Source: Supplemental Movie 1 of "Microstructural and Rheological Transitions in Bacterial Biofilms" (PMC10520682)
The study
The authors compare biofilms of Pantoea sp. YR343, a motile, rod-shaped, Gram-negative bacterium from poplar roots, with those of a transposon mutant (ΔUDP) disrupted in an operon for making and exporting an exopolysaccharide, a component of the extracellular matrix. They use microscopy and rheometry, on each strain alone and on mixtures.

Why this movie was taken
It follows the wild-type strain (WT) growing alone; a companion movie shows the mutant. Diluted cells were placed on a 1.5% agarose pad of M9 minimal medium with 0.5% glucose and sealed under a coverslip, so colonies grow confined. Single panel, phase contrast, 60X oil objective, no fluorescent marker; cells appear as dark rods on a grey background. Matrix is not labelled. One frame every 5 min; printed clock from 0 to 170 minutes. Scale bar 25 µm. The strain is identified from the text's citation of this movie, not from a label in the frames.

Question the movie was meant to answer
How do the colonies develop over time, and how are cells arranged and spaced within them?

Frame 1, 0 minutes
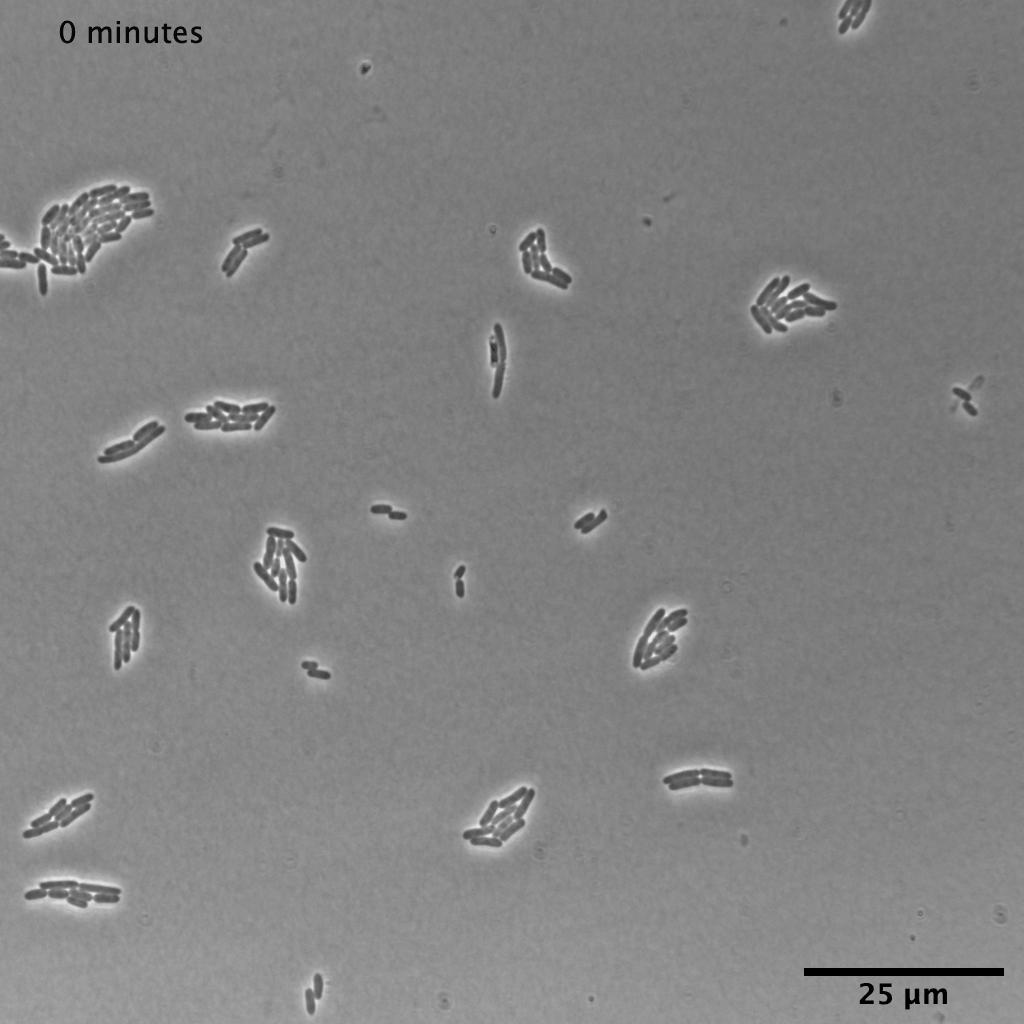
Each microcolony here is probably a small clone of Pantoea sp. YR343 rods, trapped as a single layer between agarose and glass and feeding on glucose that diffuses through the pad. In rod-shaped Gram-negative bacteria generally, the cell lengthens along its sidewalls, then constricts and splits at mid-cell, so daughters start end to end. Continued growth makes such chains buckle or slide until sisters lie side by side. Contact pushing, adhesion to the surfaces and secreted exopolysaccharide between cells should together set the spacing. This strain can make that polymer, but the matrix is unlabelled, so the movie can reveal it only indirectly, through how neighbours pack and separate.

The cells have evidently divided before the clock starts: pairs, groups of four and clusters of about eight to ten lie far apart, with one colony of a few dozen. This spread probably reflects unequal lag times or founder numbers. Most rods are roughly 2–5 µm long, as expected of cells at different stages of the division cycle. One cell in an isolated trio is different: its dark cytoplasm has drawn back from both ends of a paler envelope, as in a plasmolysed cell. Pairs lie offset or side by side, and larger groups form locally aligned patches with kinks between them. Neighbours nearly touch, but phase halos brighten the narrow gaps, so those cannot yet be read as matrix.

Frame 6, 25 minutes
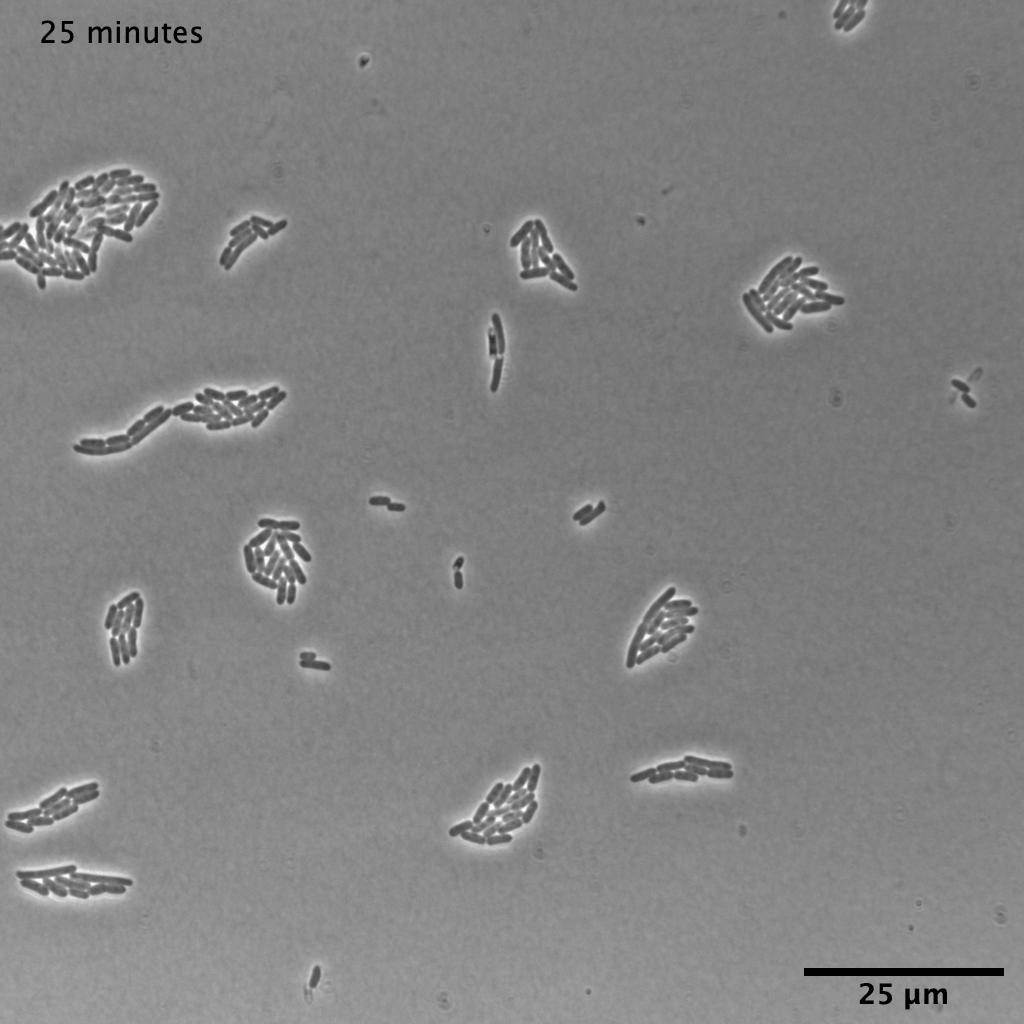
The larger groups are in active growth: rods lengthen and divide, and each colony turns that new length into both spreading and rearrangement. Several groups of four now hold about six to eight cells. The slender chain below the largest colony stretches from about 9 to 14 µm. Its inner row divides, while its smooth outer row shows no clear constriction and is probably one or two elongating, undivided cells. The chain's tip has reached the next colony, so separate families are starting to merge. Daughters slide past each other or swing out at an angle, as in the bent group of four, probably because growth pushes along the rods while neighbours and surface friction resist. Aligned patches therefore persist with kinks between them.

Most isolated pairs neither lengthen nor divide, so they look arrested or damaged rather than merely late. In one pair a cell abruptly loses its contrast between 5 and 10 minutes, leaving a faint outline; it probably lysed. In another, one rod grows from about 3 to 3.9 µm beside a partner that stays the same size, so neighbours under the same conditions differ in fate. Pale gaps inside the largest colony could be matrix, open space or overlapping phase halos.

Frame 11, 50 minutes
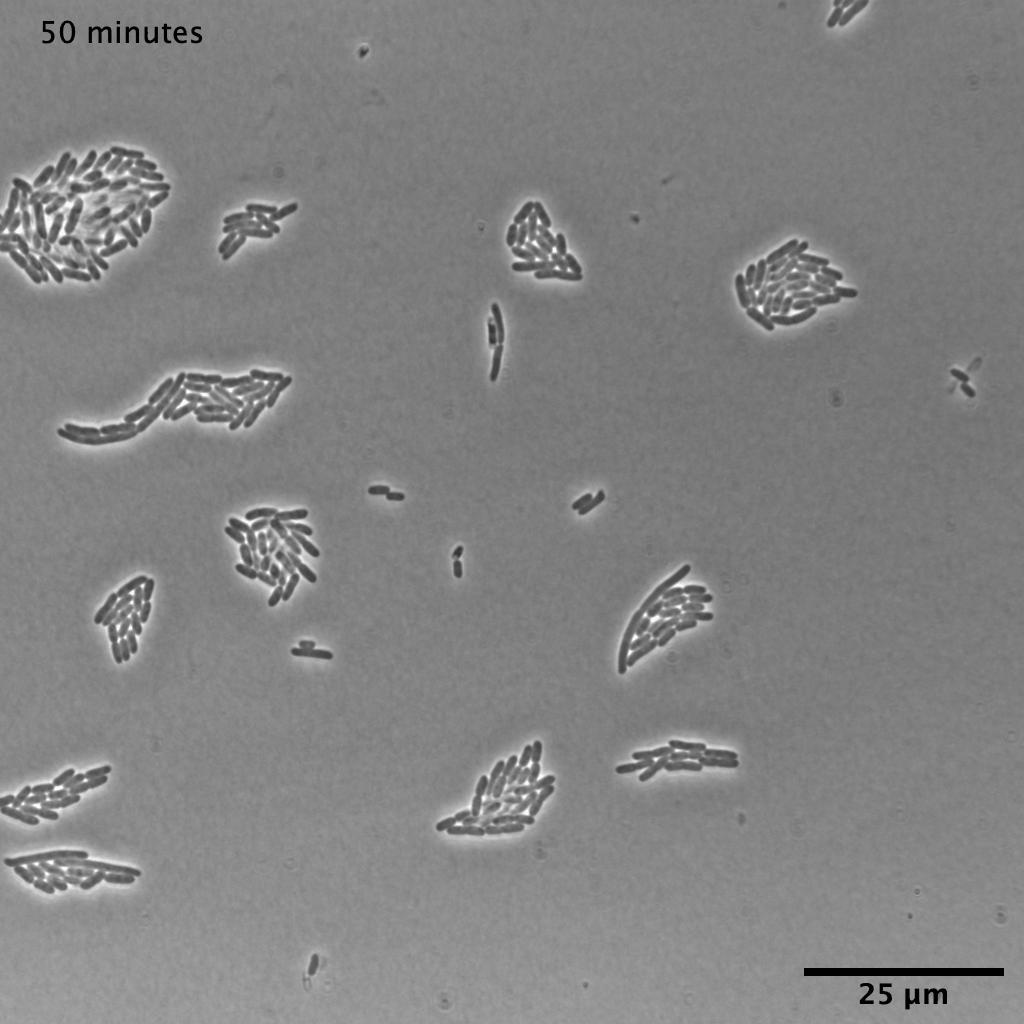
The colonies keep converting growth into spreading, and the largest may now be starting to leave the single plane. Its lower notch closes by about 40 minutes as cells rearrange around it, and the interior then turns pale and streaky, with blurred rods inside a sharp rim. Crowded central cells are probably tilting or overlapping under compression; matrix or lysed cells could add to the haze, but phase contrast cannot separate these.

The slender chain lengthens from about 14 to 19–20 µm, implying a doubling time near 50 minutes if growth is exponential. Its leading end slides alongside the neighbouring family instead of stopping end to end, so the merged group shares a side-by-side contact. The chain's outer row still shows no clear division, while the short rods lining its inner side have multiplied.

Other edge rods also lengthen without visibly separating: two form a bowed border that has doubled from about 8 µm at the start to 16 µm, probably bent by growth of the shorter cells behind them. Elongation thus continues in these cells while division lags. The longer cell of one isolated pair does the same on a smaller scale, growing from about 4 to 5 µm.

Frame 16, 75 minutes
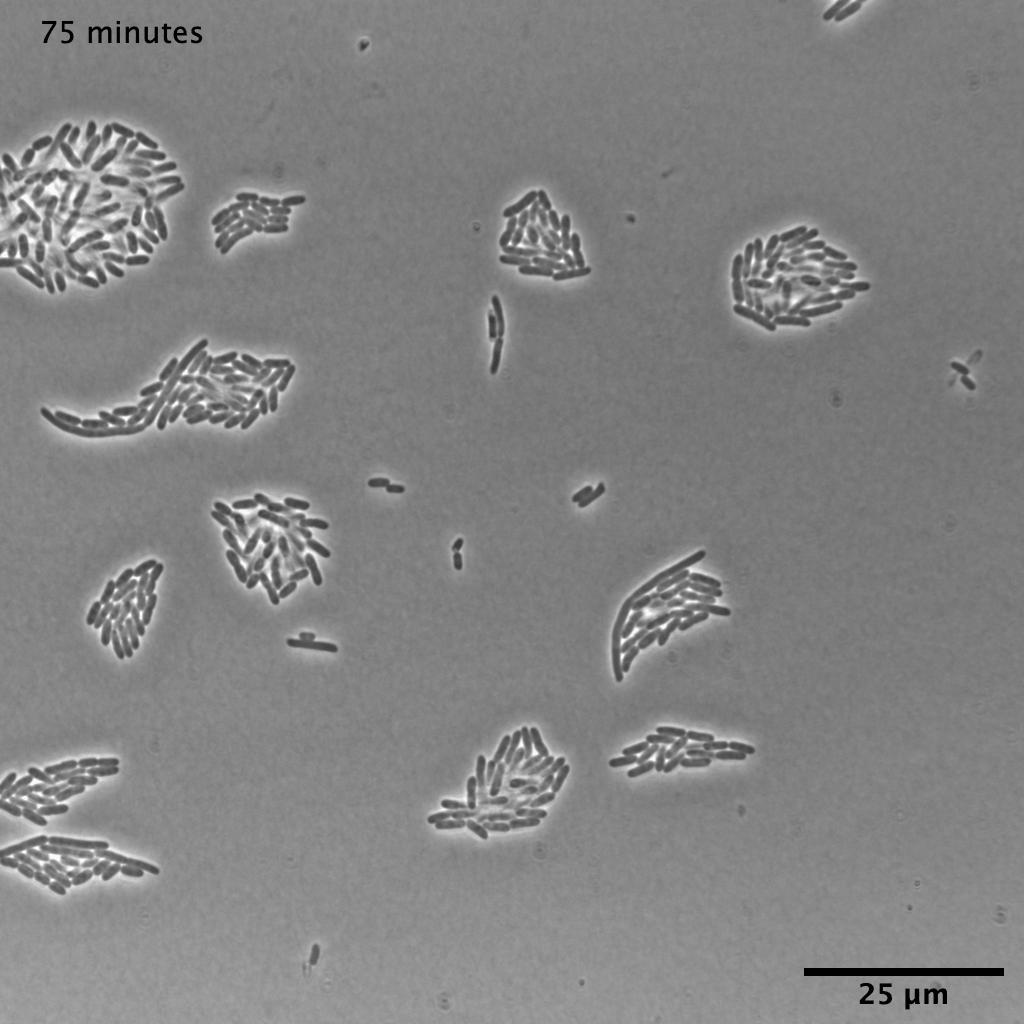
Crowding is now changing how several families are arranged, not just the largest. The largest colony grows from about 17 to 21 µm across its full visible dimension, and its sharp rods become separated by pale, streaky zones. Similar patches emerge inside three mid-sized colonies, while smaller groups stay sharp and closely aligned. This size dependence fits compression building up in the middle until cells tilt or slip into a second layer, as in other bacteria confined under agarose. The rod-like direction of many streaks favours out-of-focus cells, but matrix could also be spreading neighbours apart.

At the merged colony, the chain's leading long cells slide past the neighbouring family and protrude beyond it as the opposite tail also extends. Growth is therefore pushing both ends outward, with shear along the contact.

One isolated rod lengthens from about 5 to 6.4 µm without visibly dividing, beside a partner that does not grow. Most other isolated pairs remain static, supporting arrest rather than a shortage of nutrients across the pad.

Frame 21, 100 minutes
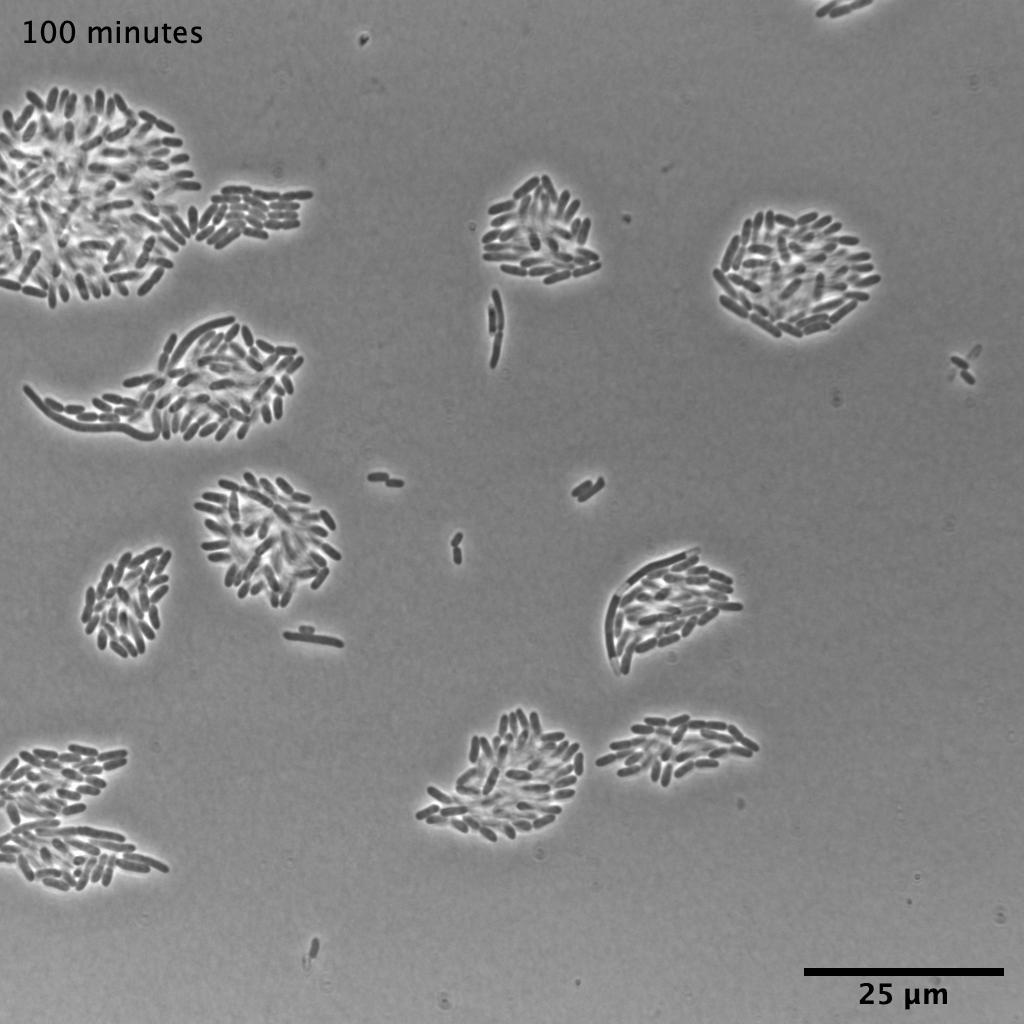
The growing families are now colliding, and each keeps expanding as its neighbours come closer. The largest colony widens from about 21 to 27 µm and its edge reaches the small family beside it by 95–100 minutes. Two lower colonies meet by about 85–90 minutes and merge, and another pair is almost touching. The small family keeps its tight, brick-like rows. Other compact groups loosen and turn streaky as they enlarge, supporting crowding as a trigger. Yet rods in the largest colony also stand farther apart, so secreted matrix may help spread them; tilted cells could still fill the pale zones. Many of its rim rods now point outward rather than along the edge.

In the merged colony, the long outer cells no longer form one smooth sweep: one stretch curves over the neighbouring family and the other hooks sharply at the contact, probably bent by growth around them.

The two long cells bordering the bowed colony nearly stop extending at about 20–22 µm combined. From 85–90 minutes their outer ends and the junction between them turn pale, while the remaining cell bodies darken. That favours cytoplasm shrinking back inside an intact envelope, as in plasmolysis, over lysis of end compartments; a link to bending is only a guess.

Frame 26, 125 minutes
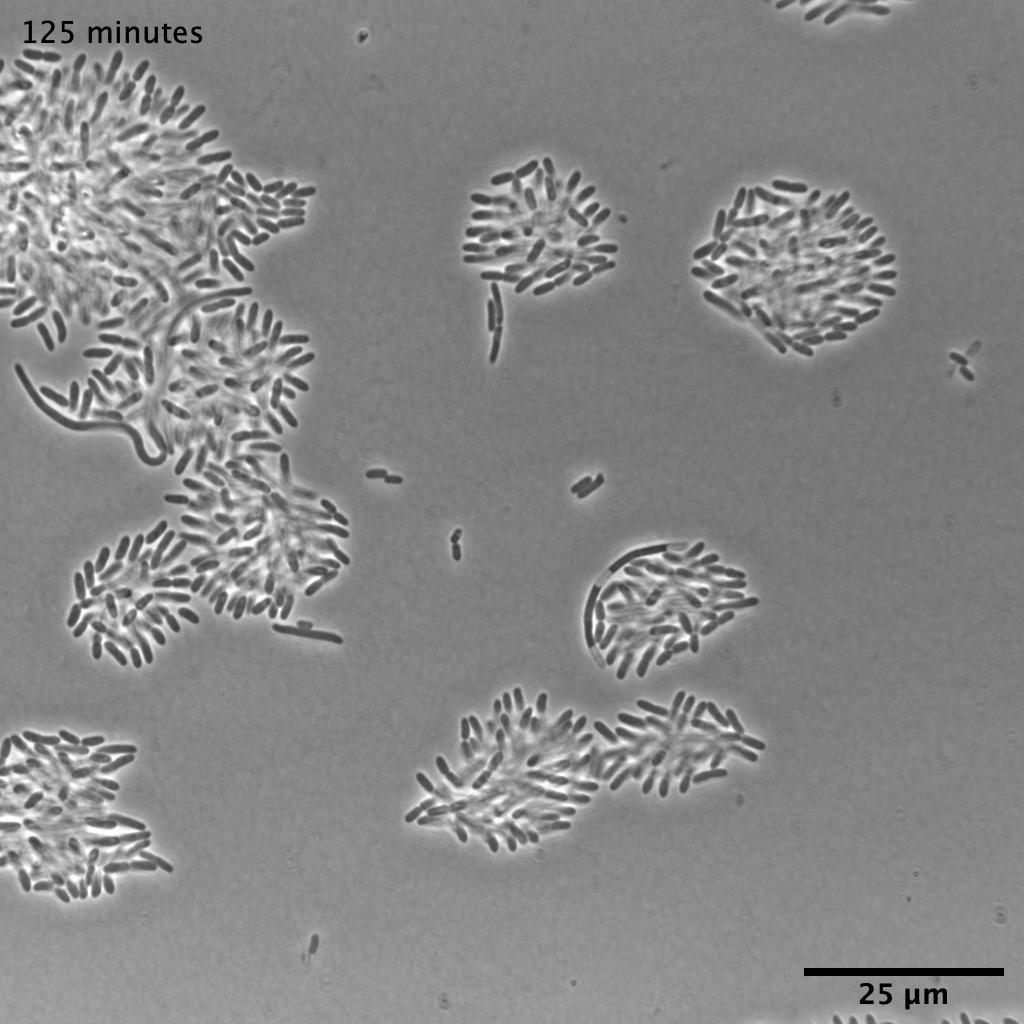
Separate families are joining into one continuous growth front. By 125 minutes four formerly separate patches, from the largest colony to the compact one, touch in an unbroken chain. Rods at several contacts blur and overlap, so growth that can no longer spread sideways is probably pushing cells over or under their neighbours. The small brick-like family shows this well: its free tip hardly advances while its rows kink and splay where the largest colony presses in.

At the merged colony, the hooked cell folds into a tight hairpin without visibly breaking, and the filament stretch between hairpin and upper arc goes out of focus. That favours displacement out of the plane, and suggests the two "long cells" may be one filament.

The rim has reversed its order: most sharp edge rods lay along the edge at the start, but now about twice as many point outward as lie along it, with clear gaps. In *Vibrio cholerae* biofilms, tilted central cells feed an outward flow that aligns the rim radially (PMC8599862); something similar may operate here, with matrix perhaps widening the gaps.

The shrunken cell of the isolated trio refills its pale ends by about 120 minutes, its dark body lengthening from 3.1 to 3.8 µm, so retracted cytoplasm can recover. The isolated long rod reaches about 9 µm undivided; growth continues while division appears blocked.

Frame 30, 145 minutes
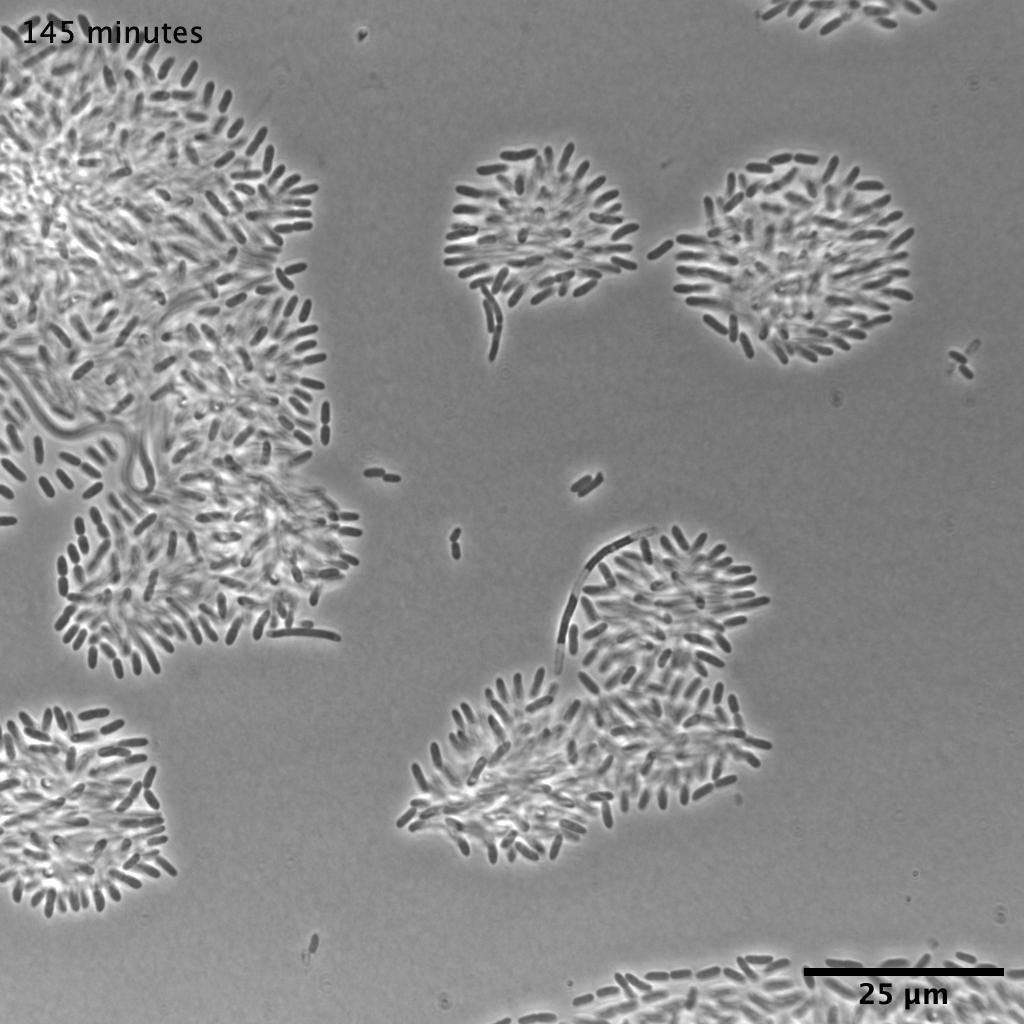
The merged families now behave as one expanding, multilayered mass that overruns its own internal borders. Between 125 and 145 minutes the notches among them fill, the sharp outlines of the filament and its hairpin blur without a visible break, and rods overlap its upper arc. Cells are therefore probably passing over or under it. From about 140 minutes loosely spaced rods also appear on its outer side; they may have crossed beneath it, or arrived from a colony beyond the field.

The bowed colony meets the lower pair by about 135 minutes. Its long border cells partly straighten and the lower one peels outward, its pale end still attached, suggesting that the dimmed compartment keeps its envelope.

A large colony advances about 7–8 µm into view from below, with many rim rods parallel to its edge, so outward pointing is not universal. Confined *E. coli* monolayers also align along their edge (PMC6180060). One rod stands alone between the two upper colonies by 145 minutes; growth pushing or motility could explain it.

The isolated long rod barely lengthens, from about 9 to 9.5 µm, as colony rods press against it. At 145 minutes it starts to bend and both its ends begin to pale, repeating what happened in the bowed border cells.

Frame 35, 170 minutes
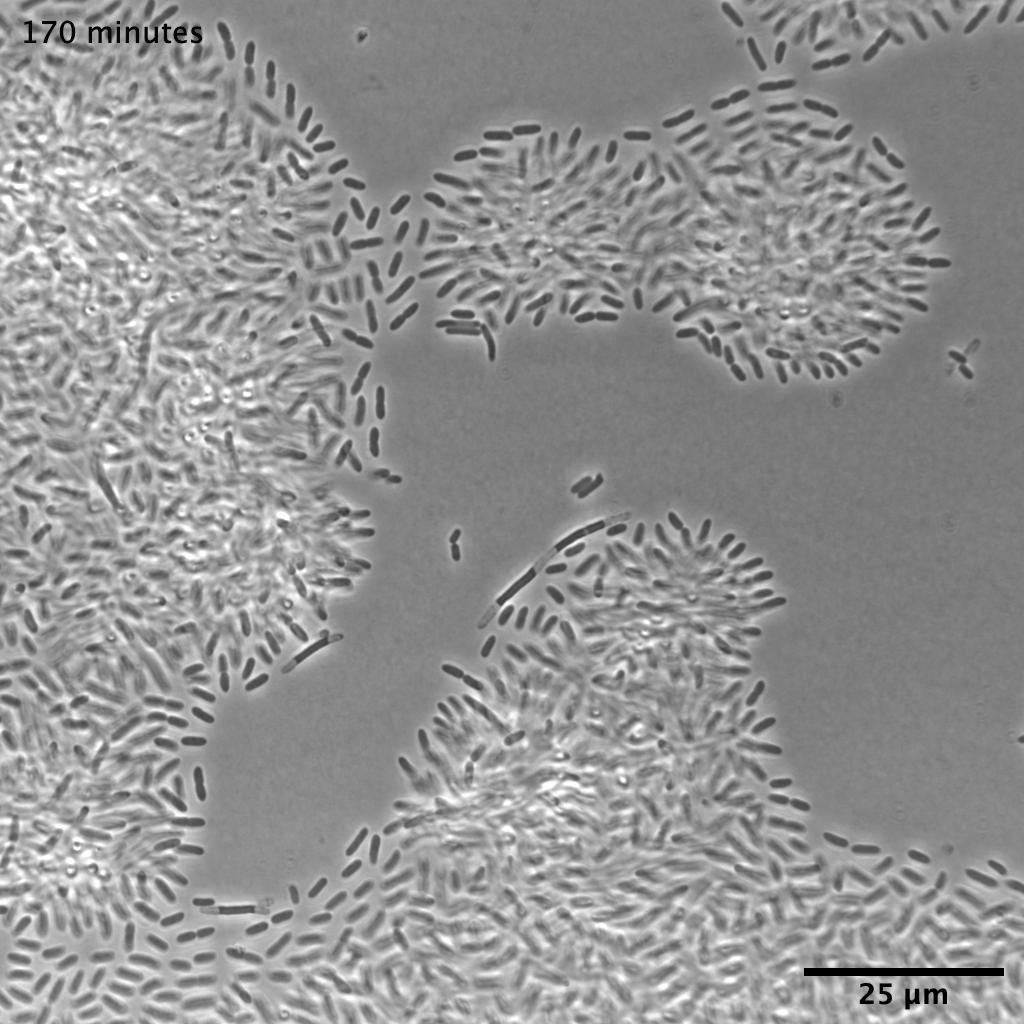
The colonies have now joined into one connected network that covers about 60% of the field, up from 35% at 145 minutes, with open gaps remaining. Its edge is spreading faster than before. The two lower-left families join the main mass by about 150–155 minutes, the two upper families merge by 155–160 and meet the main mass by 170, and the lower colony advances about 12 µm to reach the bowed group by 160. The upper right family's area rises 1.6–1.7-fold in 25 minutes, against about 1.4-fold per 25 minutes before 100 minutes. Loosely spaced, sharp rods form this thin margin, so cells may be slipping out of stacked regions, aided by matrix, liquid or motility.

Outward pointing stays dominant until about 160 minutes, then weakens by 170 as more rim rods lie parallel to the edge where fronts meet. Inside the merged mass, round refractile spots probably mark rods standing on end, supporting tilting.

The hairpin closes by about 155 minutes; one limb stays visible as a dark segment that swings round until 170, so the filament was displaced or perhaps broke rather than vanishing. The once-isolated long rod stays near 9 µm while its pale ends grow to several micrometres in total, and a similar rod appears at the lower front by 160. Blocked division and bending recur in these cells, but a shared cause is a guess.

